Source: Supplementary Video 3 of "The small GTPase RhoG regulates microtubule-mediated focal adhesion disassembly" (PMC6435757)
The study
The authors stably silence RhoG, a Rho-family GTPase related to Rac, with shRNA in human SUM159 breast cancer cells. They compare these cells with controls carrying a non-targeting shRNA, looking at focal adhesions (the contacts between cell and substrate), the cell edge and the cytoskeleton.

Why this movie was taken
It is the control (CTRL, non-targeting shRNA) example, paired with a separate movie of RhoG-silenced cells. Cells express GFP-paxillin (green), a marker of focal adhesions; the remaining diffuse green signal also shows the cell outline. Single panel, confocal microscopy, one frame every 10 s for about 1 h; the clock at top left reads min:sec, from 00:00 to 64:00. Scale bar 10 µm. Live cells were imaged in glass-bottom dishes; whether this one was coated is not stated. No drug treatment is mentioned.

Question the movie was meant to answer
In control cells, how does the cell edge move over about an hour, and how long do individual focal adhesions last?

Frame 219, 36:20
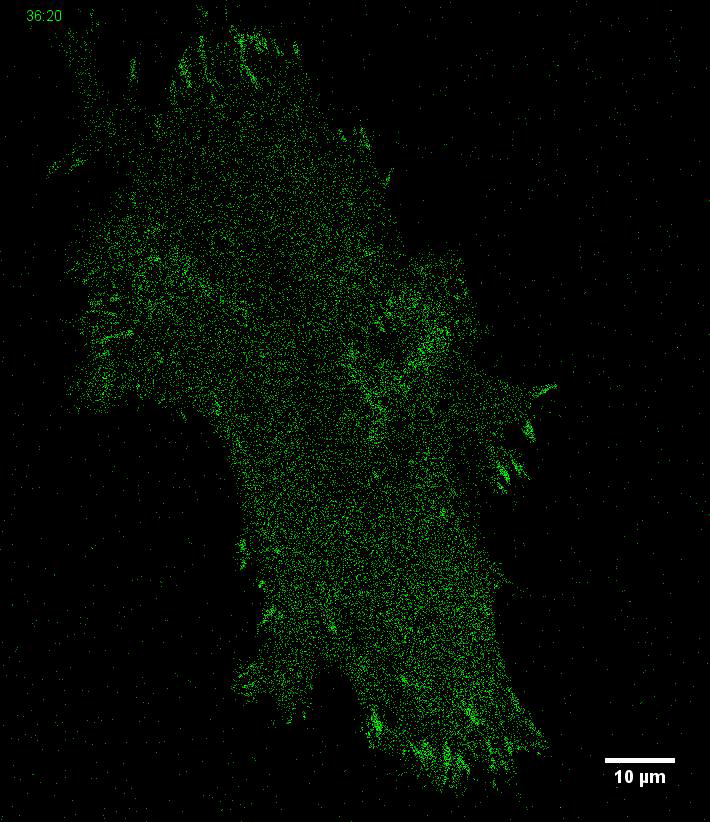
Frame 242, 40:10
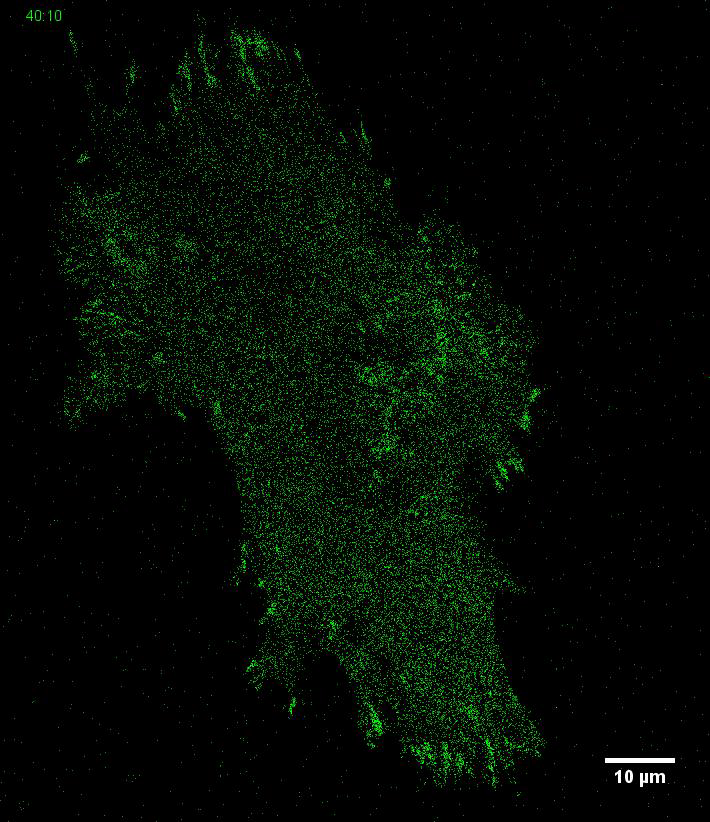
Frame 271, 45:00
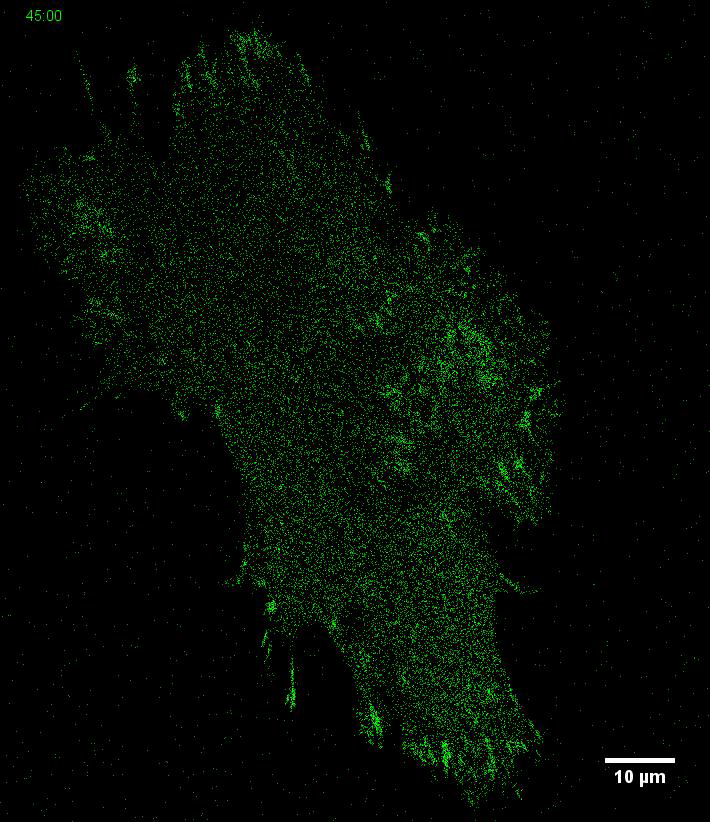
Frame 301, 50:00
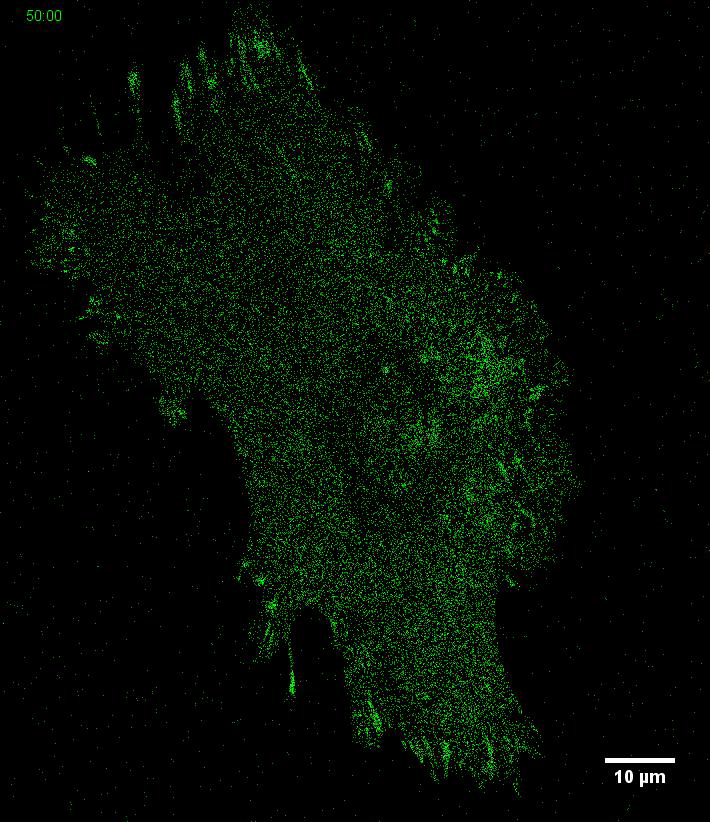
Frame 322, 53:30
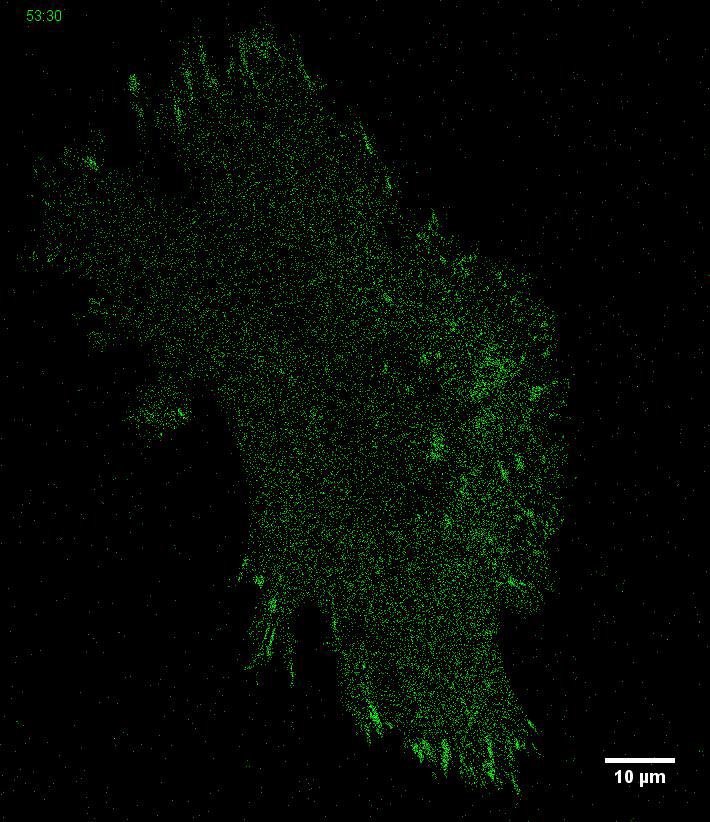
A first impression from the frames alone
Colliding paxillin fronts merge and leave long-lived patches instead of disappearing. Seen: around frames 209-220 the right ring and older arc meet in a V-shaped or heart-shaped figure. Afterward grainy patches remain nearly in place: the inner one condenses around 51:40, reopens hollow at about 54:30 and disperses by about 58:20, while the outer lasts longer. Known: ideal excitable waves annihilate on collision because each runs into the other's refractory zone. Inference: this paxillin structure may be bistable, pinned by adhesions, or converted into another structure at the collision. The hollow reopening looks like a failed second ring.

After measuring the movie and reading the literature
Two adhesion-protein rings meet, fuse and mostly move on
In one control breast cancer cell, an expanding ring of the adhesion protein paxillin met an older moving arc once; the facing parts faded, the rest joined into one band, and the later "patches" are fragments of that band rather than a clear product of the meeting.

This rests on one collision in one cell; none of three other opened movies shows another. No actin, PIP3, integrin or z data exist, so mechanism is untested.

A control SUM159 cell makes granular bands of paxillin that travel under the cell body. One starts as a ring on the left edge at about frame 35 and becomes an arc crossing the nuclear shadow at about 0.5-0.6 µm/min. A second ring appears near the nucleus at about frame 174 and grows towards the arc and the right edge. The first reader is right that they meet: two objects at frame 211 are one by frame 216, in a V or heart shape. Signal, drift and repeated-frame checks are clean.

What follows differs from the claim. Where the fronts face each other, both fade to near background while the ring's outward wall stays bright. So the fronts do disappear there. Whether contact caused it is not shown: the arc had been losing its upper limb, with no partner, since about frame 155-180, and the ring's facing wall was weak. The rest joins into one band, which splits into inner and outer patches only at frames 291-296, about 12 minutes later. The inner patch is not fixed; it moves about 0.5 µm/min while shrinking. Its 'hollow reopening' is a notched J that never grows into a ring.

Some measurements favour the first reader. The line through the cusp slows from 0.59 to 0.18 px/frame, row speeds below it are mixed and some stop, the outer patch nearly stops in one direction, and at the cusp the upper tail of dwell is longer (95th percentile 82 against 48 frames; half-width 12.2 against 6.3-8.2 minutes), although the median is ordinary (34 against 31). But the path of the uncollided free end also dwells longer (39), a ring-1 patch with no partner persists too, and fixed puncta trail ring 1 where nothing collided. A special collision-made state is not needed.

The best account is ordinary front fusion, about 60%; coincidental fading is the main rival. Bernitt et al. described facing fronts annihilating and the rest merging in circular dorsal ruffles, and a bistable model also gives fusion, so this event cannot separate excitable from bistable. Paxillin-containing ventral rosettes are known in breast cancer cells, and adhesive waves in U2OS. The source text, Figs 1, 2 and 4, and the supplement text do not mention rings. A new case of a known kind, of low interest.

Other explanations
1) Coincidence: both facing walls were fading anyway and the remains only came to lie together. For: arc area and upper limb fall before contact. Against: a continuous bridge forms and the band holds over f261-291. About 25%.
2) A long-lived state made by the collision (first reader). For: cusp p95 82 vs 48 frames, FWHM 12.2 vs 6.3-8.2 min, slowing at the cusp. Against: cusp median 34 vs 31; the uncollided free-end path also dwells longer (39), so slowing with time or near the edge would do; the split is 12 min late. About 10%.
3) Pinning by adhesions. For: fixed puncta remain (cusp line f300-344) and the outer patch nearly stops beside edge adhesions. Against as collision-specific: fixed streaks also trail ring 1 where nothing collided. About 25% as a contribution.
4) Excitable versus bistable fronts: a published bistable model also fuses colliding fronts; the outcome cannot decide. Undecided.
5) Circular dorsal ruffles: fusion, arcs and edge stalling fit; the focal plane argues against. About 20%.
6) Drift, repeated frames, noise: excluded (E up to about 2.5).
7) Failed second ring: no closed hole or expansion around f321-351. About 5%.

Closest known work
Nearest: PMC4289068 (opened), Bernitt 2015, circular dorsal ruffles in fibroblasts: facing fronts annihilate, 'the remaining parts ... merged and formed one large CDR'; arcs split off and stall at edges. Same sequence; differs in dorsal actin ruffles, about 7 µm/min, and annihilation at about 12 µm rather than close to contact.
PMC5481797 (opened), Bernitt 2017: bistable model; colliding circular fronts fuse; pinned fronts live longer.
PMC4370635 (opened), Marchesin 2015: ventral rosette-like rings in MDA-MB-231 breast cancer cells, expanding as waves, with paxillin, vinculin and β1-integrin, merging with the cell edge. Same kind of structure; ARF6/EGF-driven; no collision in the passages read.
PMC3206032 (opened), Case & Waterman 2011: adhesive ventral waves with paxillin in U2OS; no collision in the passages read.
PMC5765046 (opened): podosome rosettes divide by fission.
Left as new: only that one such meeting is visible with paxillin in a SUM159 cell.

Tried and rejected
The claim of my first draft that the free end kept an unchanged speed was withdrawn: its 'before' window overlapped contact, and stricter windows give mixed speeds. The claim that the collision shows annihilation was narrowed for the same reason: the arc was already shrinking. First kymograph script returned nothing, redone in a check. Phase correlation on adhesion crops gave implausible shifts, replaced by centroid tracking. Dwell at thresholds 1.3/1.5/1.6: cusp medians 41/30/25 vs isolated 34/28/25, p90 76/55/50 vs 48/40/37. Some row-ridge values jump between grains or adhesions and were not used singly. Search for actin waves in breast epithelial cells found nothing closer.

